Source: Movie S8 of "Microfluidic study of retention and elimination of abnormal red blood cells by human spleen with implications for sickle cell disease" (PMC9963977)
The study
The authors build an oxygen-controlled spleen-on-a-chip. One module (S-Chip) has narrow slits; the other (M-Chip) has human THP-1 macrophages cultured on the floor of a blood channel, beneath a gas channel that sets the oxygen level. They compare red blood cells (RBCs) from healthy donors and from homozygous sickle cell patients (SS RBCs).

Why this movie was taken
It is one of a set filming single RBCs with THP-1 macrophages in the M-Chip under different conditions. Here the RBC is an irreversibly sickled SS cell, meaning one that keeps a sickled shape even when oxygenated, under normoxia. Single panel, grey-level microscopy with no fluorescent marker visible. The RBC is the smooth, dark-edged crescent in the first frame; the large granular cells are taken to be macrophages. The movie is sped up 64×; the real frame interval is not given, and the first and last frames show no clock or scale bar. Whether flow is on is not stated.

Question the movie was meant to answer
How do the macrophage and this RBC interact over time, and does the shape, size or position of either change?

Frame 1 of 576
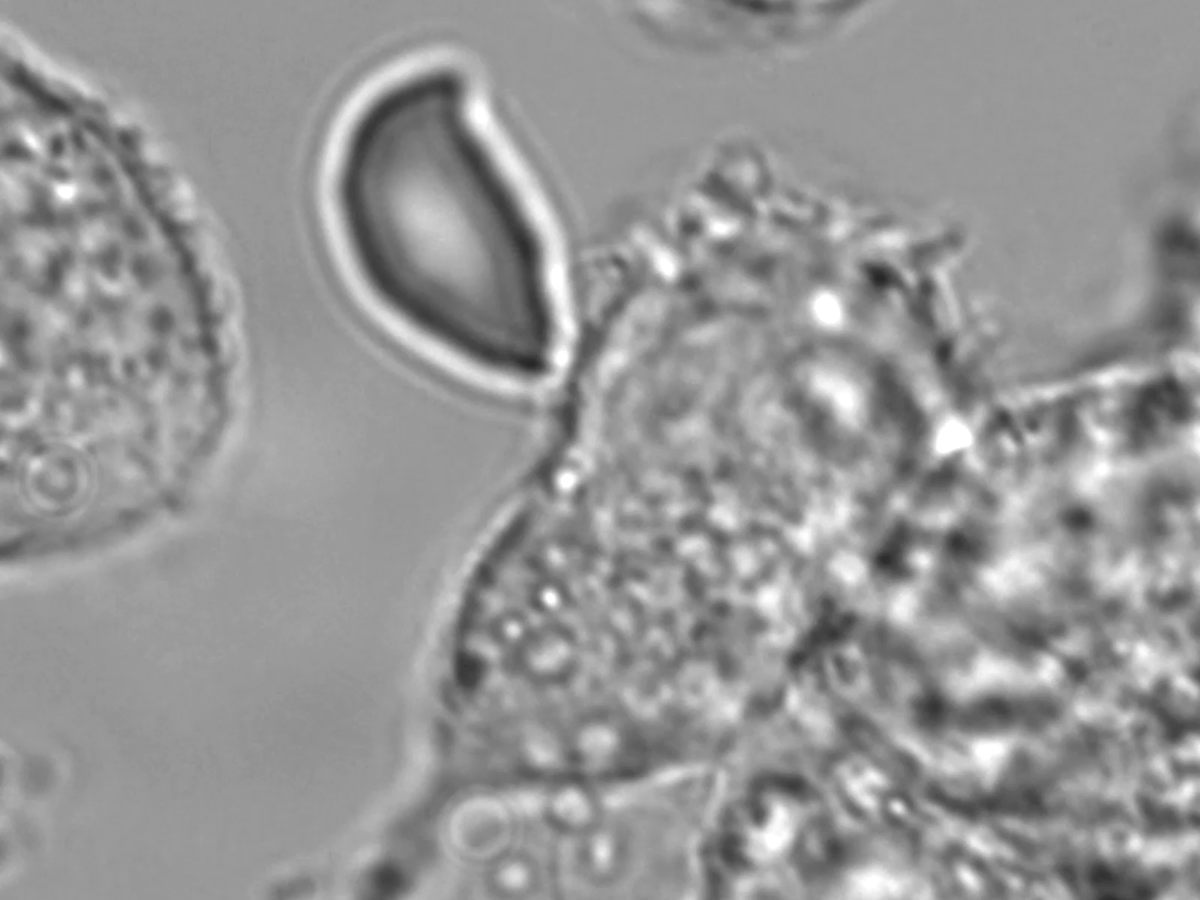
This is a model of the spleen's red-pulp checkpoint, where macrophages touch passing red cells and engulf those with abnormal surfaces. In other work, sickle cells carry removal signals such as exposed phosphatidylserine and antibody bound to clustered band 3. Macrophage receptors that bind these signals drive actin to push membrane around the target, which is then digested in a phagolysosome. The irreversibly sickled cell keeps its shape because its membrane skeleton is permanently remodelled and the cell is dehydrated. Under normoxia most of its haemoglobin S should be depolymerized, so the test is whether a stiff, misshapen cell is held and eaten without hypoxic sickling.

At the start, the red cell is outside the macrophage and whole, with a smooth, unbroken outline, two pointed ends and one nearly straight side. One tip meets, or nearly meets, the flank of the central macrophage, while most of its body remains free; a single image cannot tell adhesion from chance apposition. The macrophage looks active, with a ruffled, probably actin-rich margin beside the red cell and a cytoplasm full of granules and vesicles. A smoother rounded area is probably its nucleus. No phagocytic cup encloses the red cell yet.

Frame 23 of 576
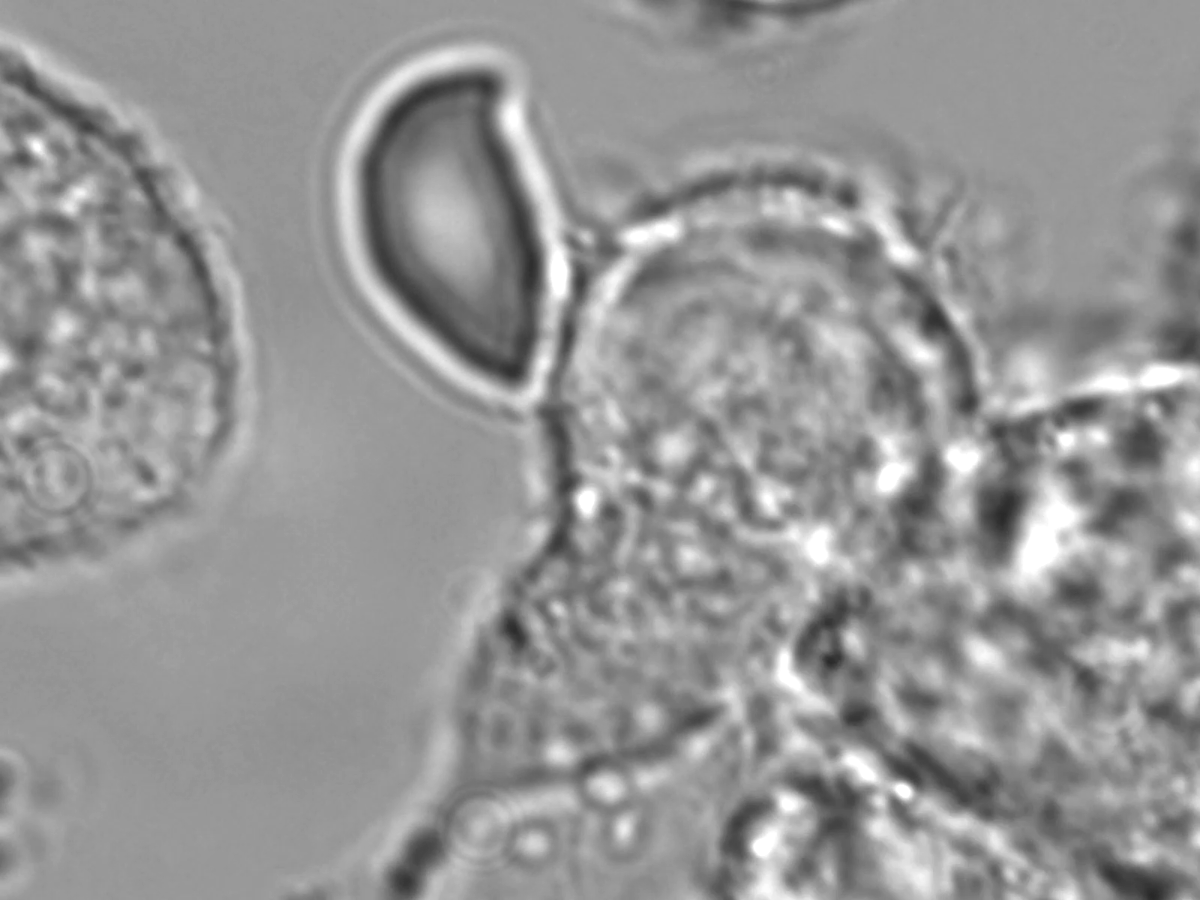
The macrophage keeps hold of the sickled cell and starts to bring more of its surface into contact, but engulfment has not begun. The red cell stays beside the flank and pivots slightly, swinging its free tip toward the macrophage so that its straight side now lies more nearly parallel to the macrophage surface. A short projection from the macrophage's shoulder reaches, or nearly reaches, the middle of that side. Such persistence favours tethering over chance apposition, though with flow unknown, drift or being pushed by the macrophage could also turn it.

The macrophage is reshaping too: its shoulder becomes a rounded dome, its lower flank draws inward, and the ragged ruffles give way to a smoother edge. Cortical actin and myosin probably drive this, although a change in focal plane could exaggerate the smoothing. The red cell keeps its outline and size as it turns, as expected of a stiff, permanently remodelled membrane skeleton.

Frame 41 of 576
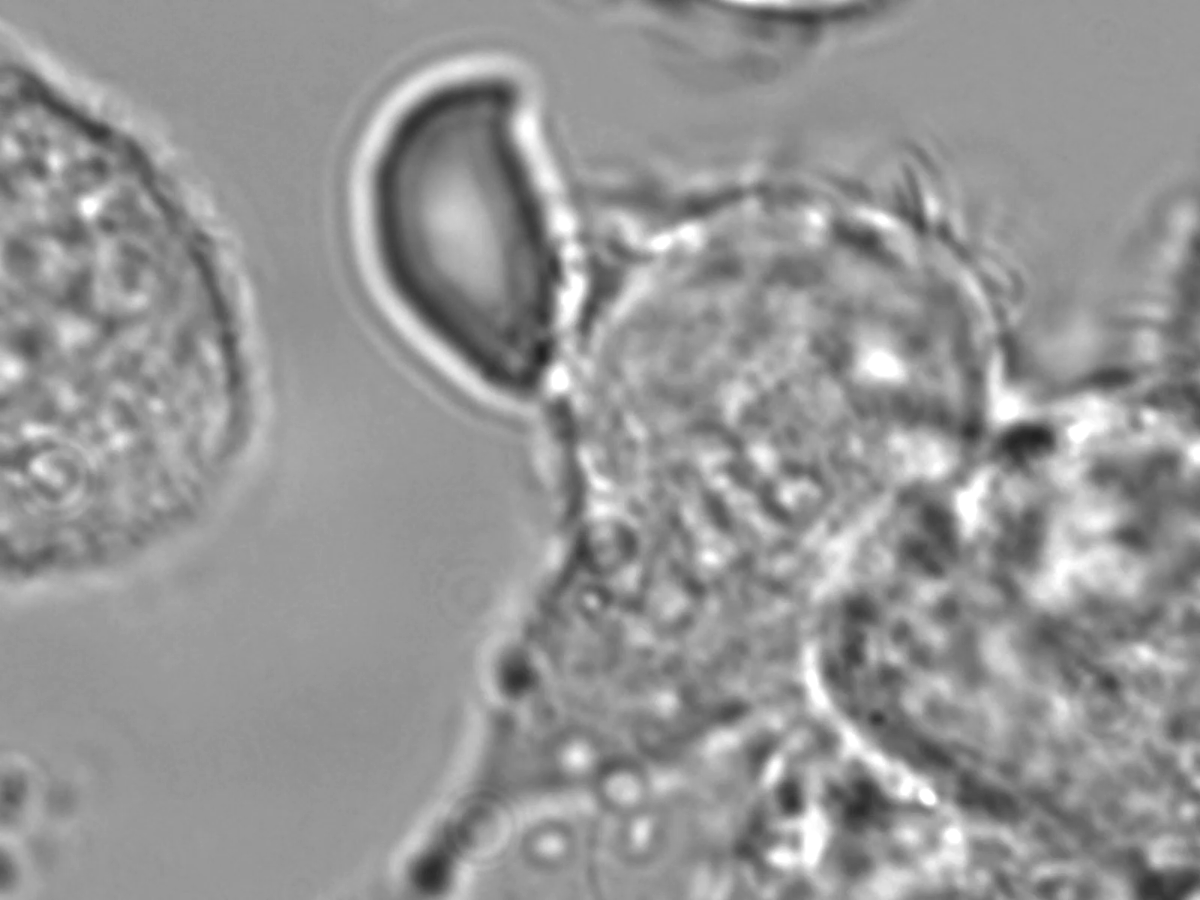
The macrophage is turning a narrow attachment into a broader one while the sickled cell stays put. The projection from its shoulder has become a small web of membrane spanning the gap to the red cell's straight side, and a thin ruffle now reaches from the top of the dome toward the same face. The lower tip also sits closer against the flank. This spread along one face fits receptors engaging one after another, with actin-driven protrusion, though receptors and actin are not labelled. It strengthens the case for adhesion over chance contact.

The earlier pivot has stopped; the small displacement is shared by neighbouring cells, so it is field drift, not pulling. The outer curved side remains free and the outline is essentially unchanged, so there is still no enclosing cup. Fine spikes and ruffles return over the dome, including its far shoulder, so the surface activity is not confined to the target and may partly be general probing. The border with the adjoining macrophage sharpens, possibly through reshaping or focus.

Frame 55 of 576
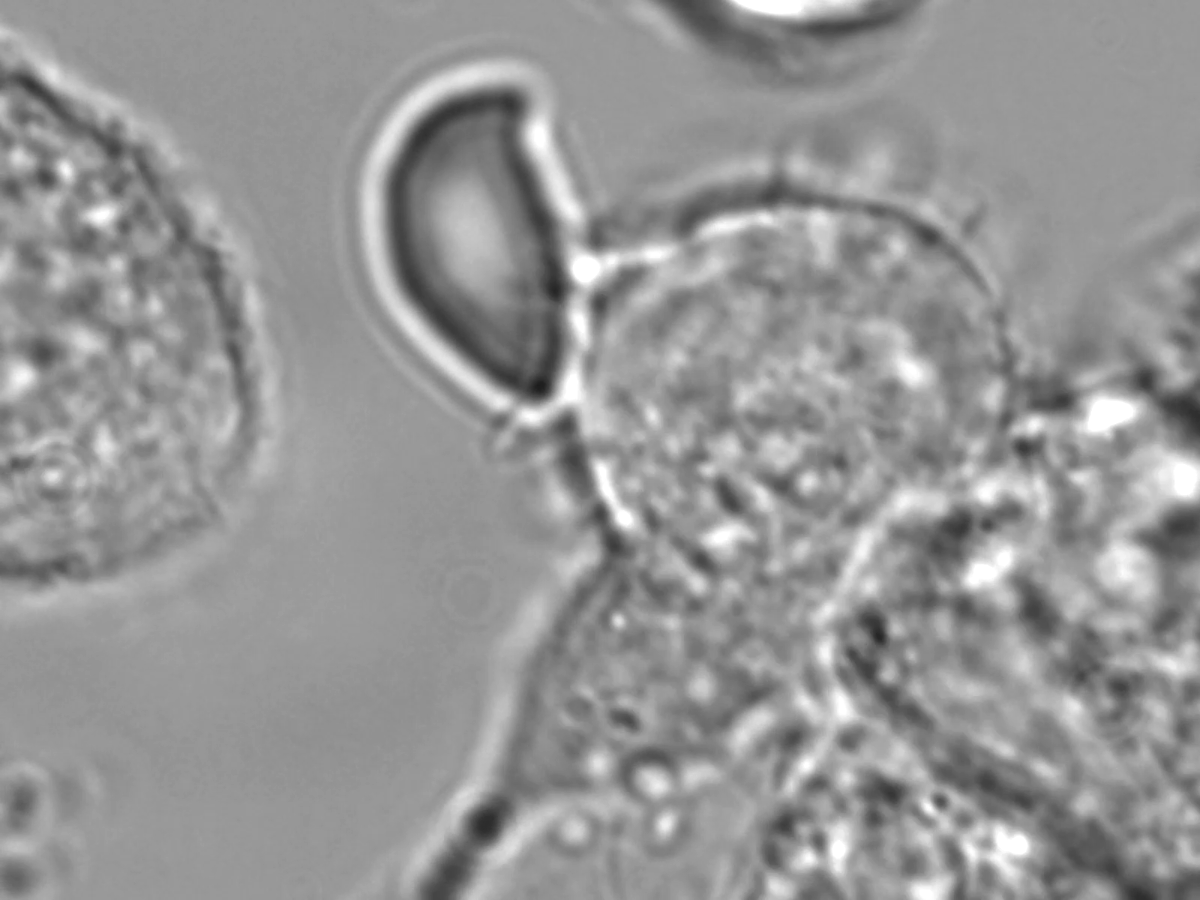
The macrophage is consolidating its grip and may be starting to reach around the sickled cell's lower tip. Its membrane web condenses into a compact bridge at the middle of the straight side. Below that bridge, the dome has closed much of the gap to the red cell, beyond the field drift shared with neighbouring cells. Small spikes appear beneath the lower tip partway through the interval and persist, so they are probably filopodia-like extensions from the flank; their attachment is not resolved. They could be an early cup edge or just more probing.

The macrophage also narrows below the contact, separating a rounder dome from its spread lower body. Actomyosin contraction of the cortex could produce this waist while adhesion holds the target, and the long spikes on the far shoulder recede as a thicker ruffle forms over the top. The red cell neither bends nor visibly shrinks, and its outer curve stays uncovered, so binding is advancing without clear engulfment.

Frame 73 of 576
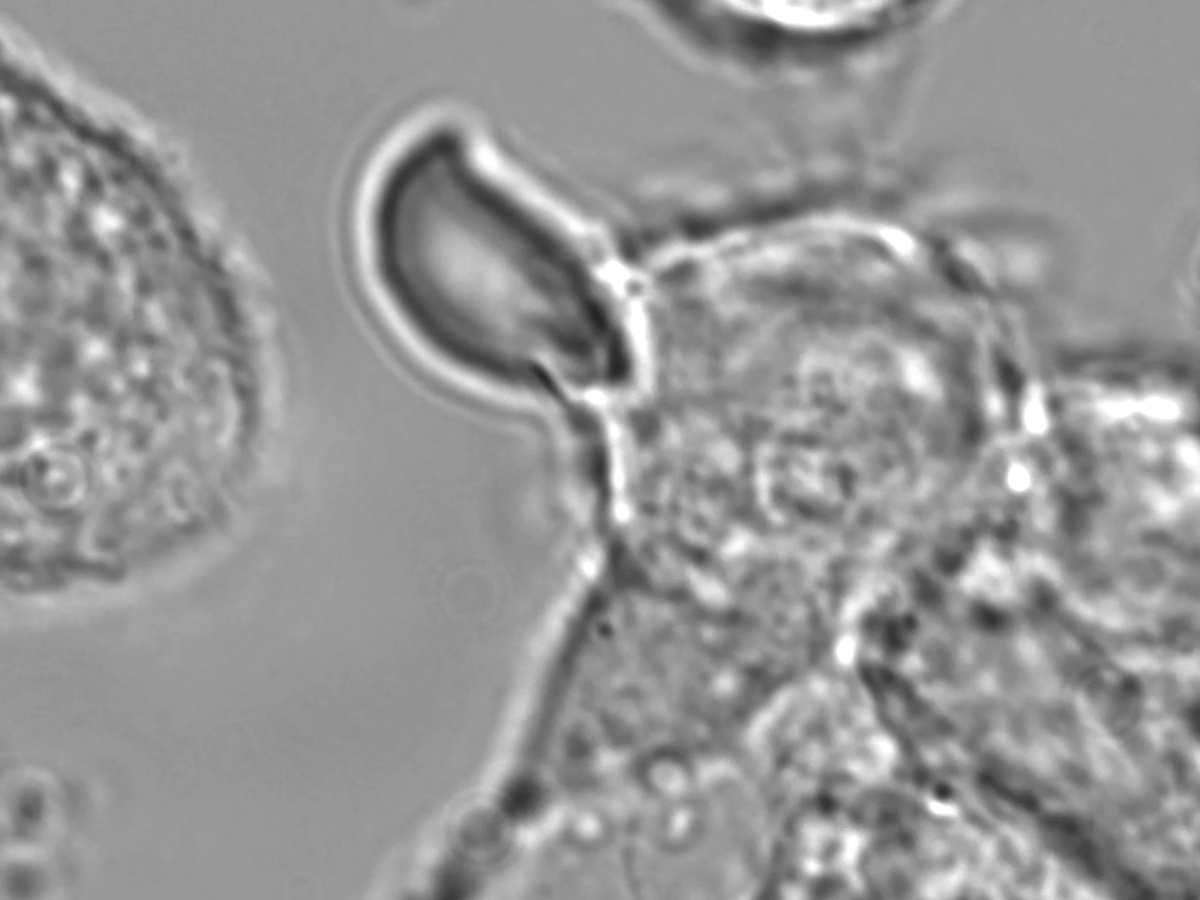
The macrophage gains a second hold on the sickled cell's lower tip, and the red cell then pivots into its flank. The red cell barely moves at first while filopodia-like spikes lengthen beneath that tip. A thin process then runs along the tip's outer edge, and late in the interval the red cell turns by about 25°, mostly within six frames. Its lower tip swings into a notch in the macrophage flank and its free tip swings away, reversing the earlier pivot. Neighbouring cells do not turn with it, so drift cannot explain this.

With the bridge on one side of the tip and the new process on the other, the macrophage could be forming an early phagocytic cup, or could simply be gripping the tip at two points. Actin-driven protrusion, with myosin pulling inward, could produce the turn. In other work, strongly curved particle ends are often, but not always, the easiest place to start engulfment (PMC5689517).

Dark streaks at the tip may be overlying macrophage membrane or local wrinkling of the red cell. Most of the red cell remains outside, with no clear shrinkage.

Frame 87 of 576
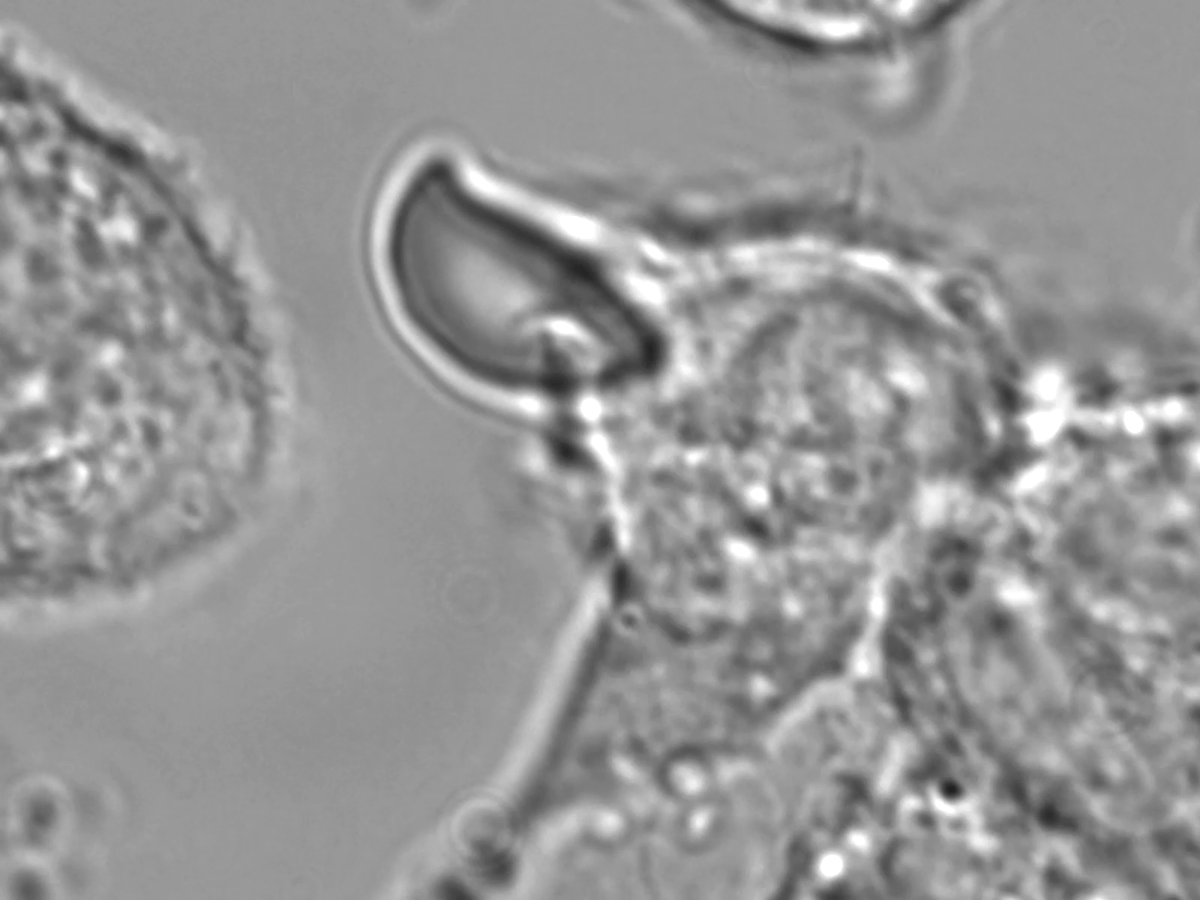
The macrophage keeps its two-sided hold while the sickled cell's lower tip slides further over, or into, the dome; whether membrane is closing around it is undecided. After a quiet start, the red cell turns by only about another 10°: its lower tip overlaps the dome more while its free tip swings outward and down, beyond the shared drift. Macrophage membrane then fills the wedge beside the straight side, so the compact bridge merges into a broad contact and a thin ruffle follows that face.

On the outer curve, the process thickens into a knot, and the streaks become a curved edge farther from the tip. This may be a membrane lip advancing over the red cell, although a local dent in its membrane would look similar. Actin-driven protrusion on both sides, with inward traction, could explain the turn, but the tip may equally be lying on top of the macrophage.

The red cell keeps its length and most of it remains outside. A smooth round region, probably the nucleus, becomes clearer behind the contact, through repositioning or a focus change.

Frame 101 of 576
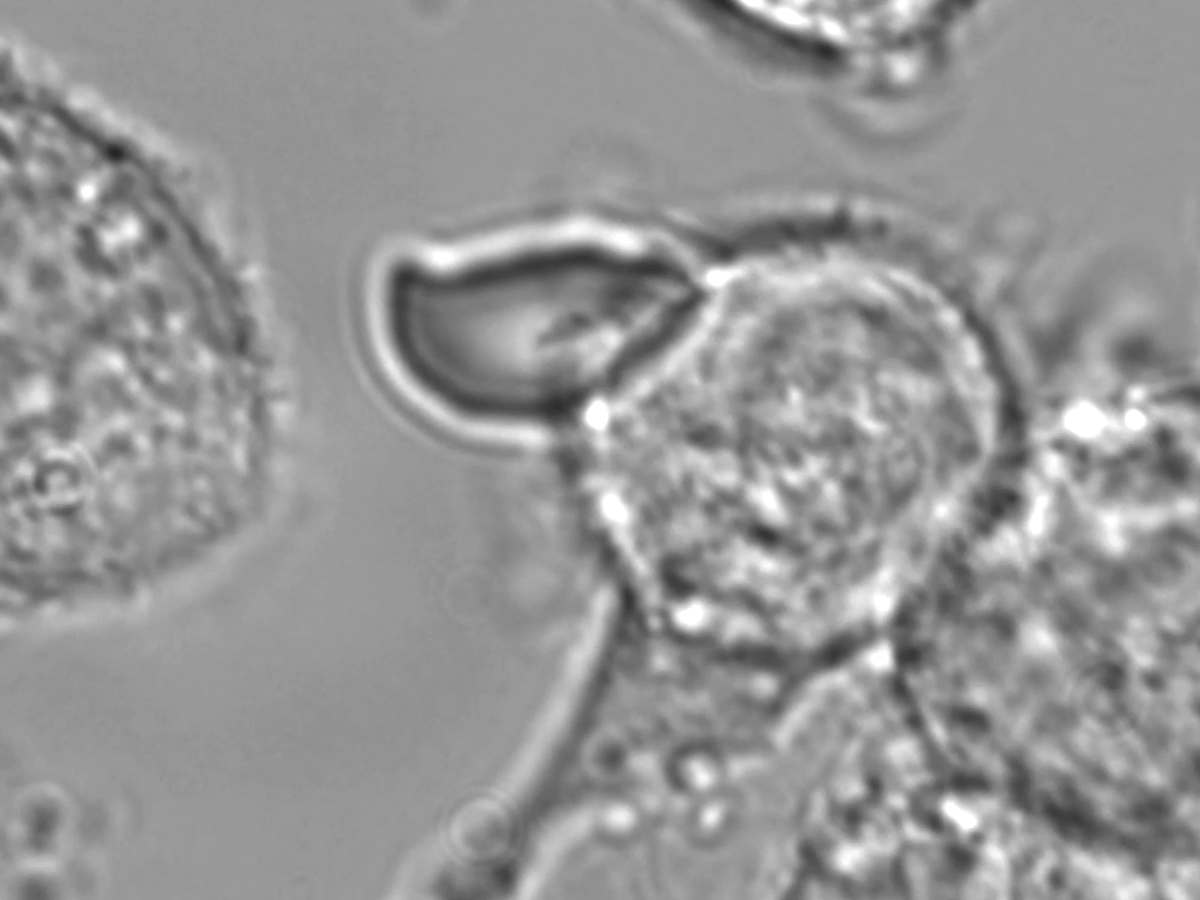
The macrophage rounds up and changes how it holds the sickled cell, without taking in more of it. The red cell turns the same way through roughly another 40°, levelling its straight side. Late in the interval its attached tip stops overlapping the dome and shifts to the dome's upper edge, and the outer curve beside it flattens into an oblique face against the macrophage. The straight side, now slightly convex, is largely free of the broad contact seen earlier, and the outer process fades to a small anchor point. This looks like a shallow, shifting grip rather than an advancing cup.

The flattened end and convex side are the first hint that this stiff cell may deform under adhesion and pressure from the dome, although tilting could mimic both. Its length is nearly unchanged, and the inner streak persists, still either a fold or overlying membrane.

The macrophage becomes almost spherical, with a sharp boundary from its thin spread base and fewer ruffles. Cortical actomyosin contraction probably drives this, and may also be what turns the red cell.

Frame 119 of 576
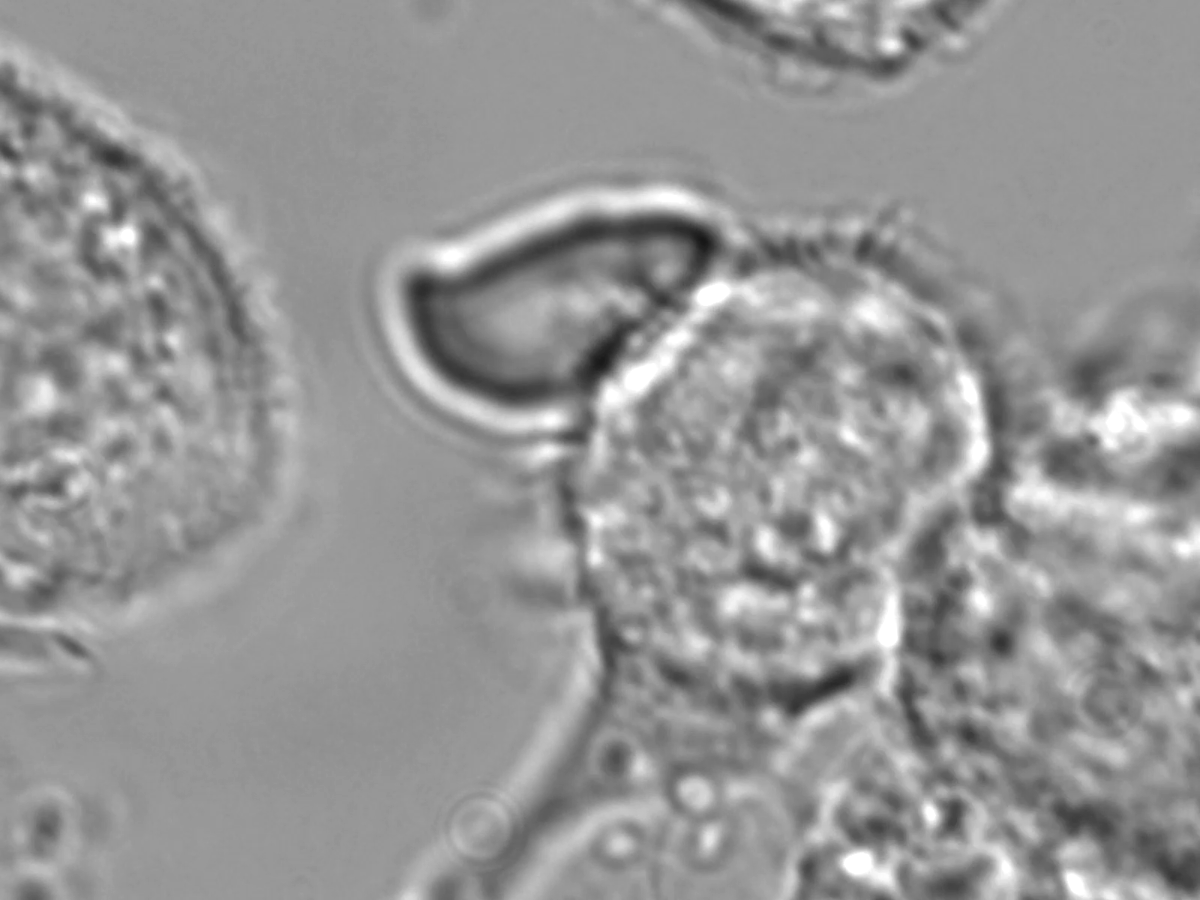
The macrophage keeps the sickled cell on a broad but shallow contact and still does not enclose it. For most of the interval the red cell hardly moves. Meanwhile, a faint dark band crosses its attached end parallel to the contact, and a pale arc of the dome's edge briefly overlaps its lower corner. Both then fade, so this may have been a membrane lip that advanced and withdrew, or just a tilt.

Near the end, the red cell turns abruptly in its earlier direction: its attached end rises along the dome's shoulder and now looks blunt, while the side facing away from the macrophage bows further. This strengthens the hint of deformation, with adhesion probably flattening the end, although rolling could mimic it. Its length is essentially unchanged and most of its body remains free.

The macrophage partly reverses its rounding: its flank straightens, its waist broadens and its far side indents beside the neighbouring macrophage. Short spikes return over the top, consistent with relaxing cortical tension and renewed actin protrusion.

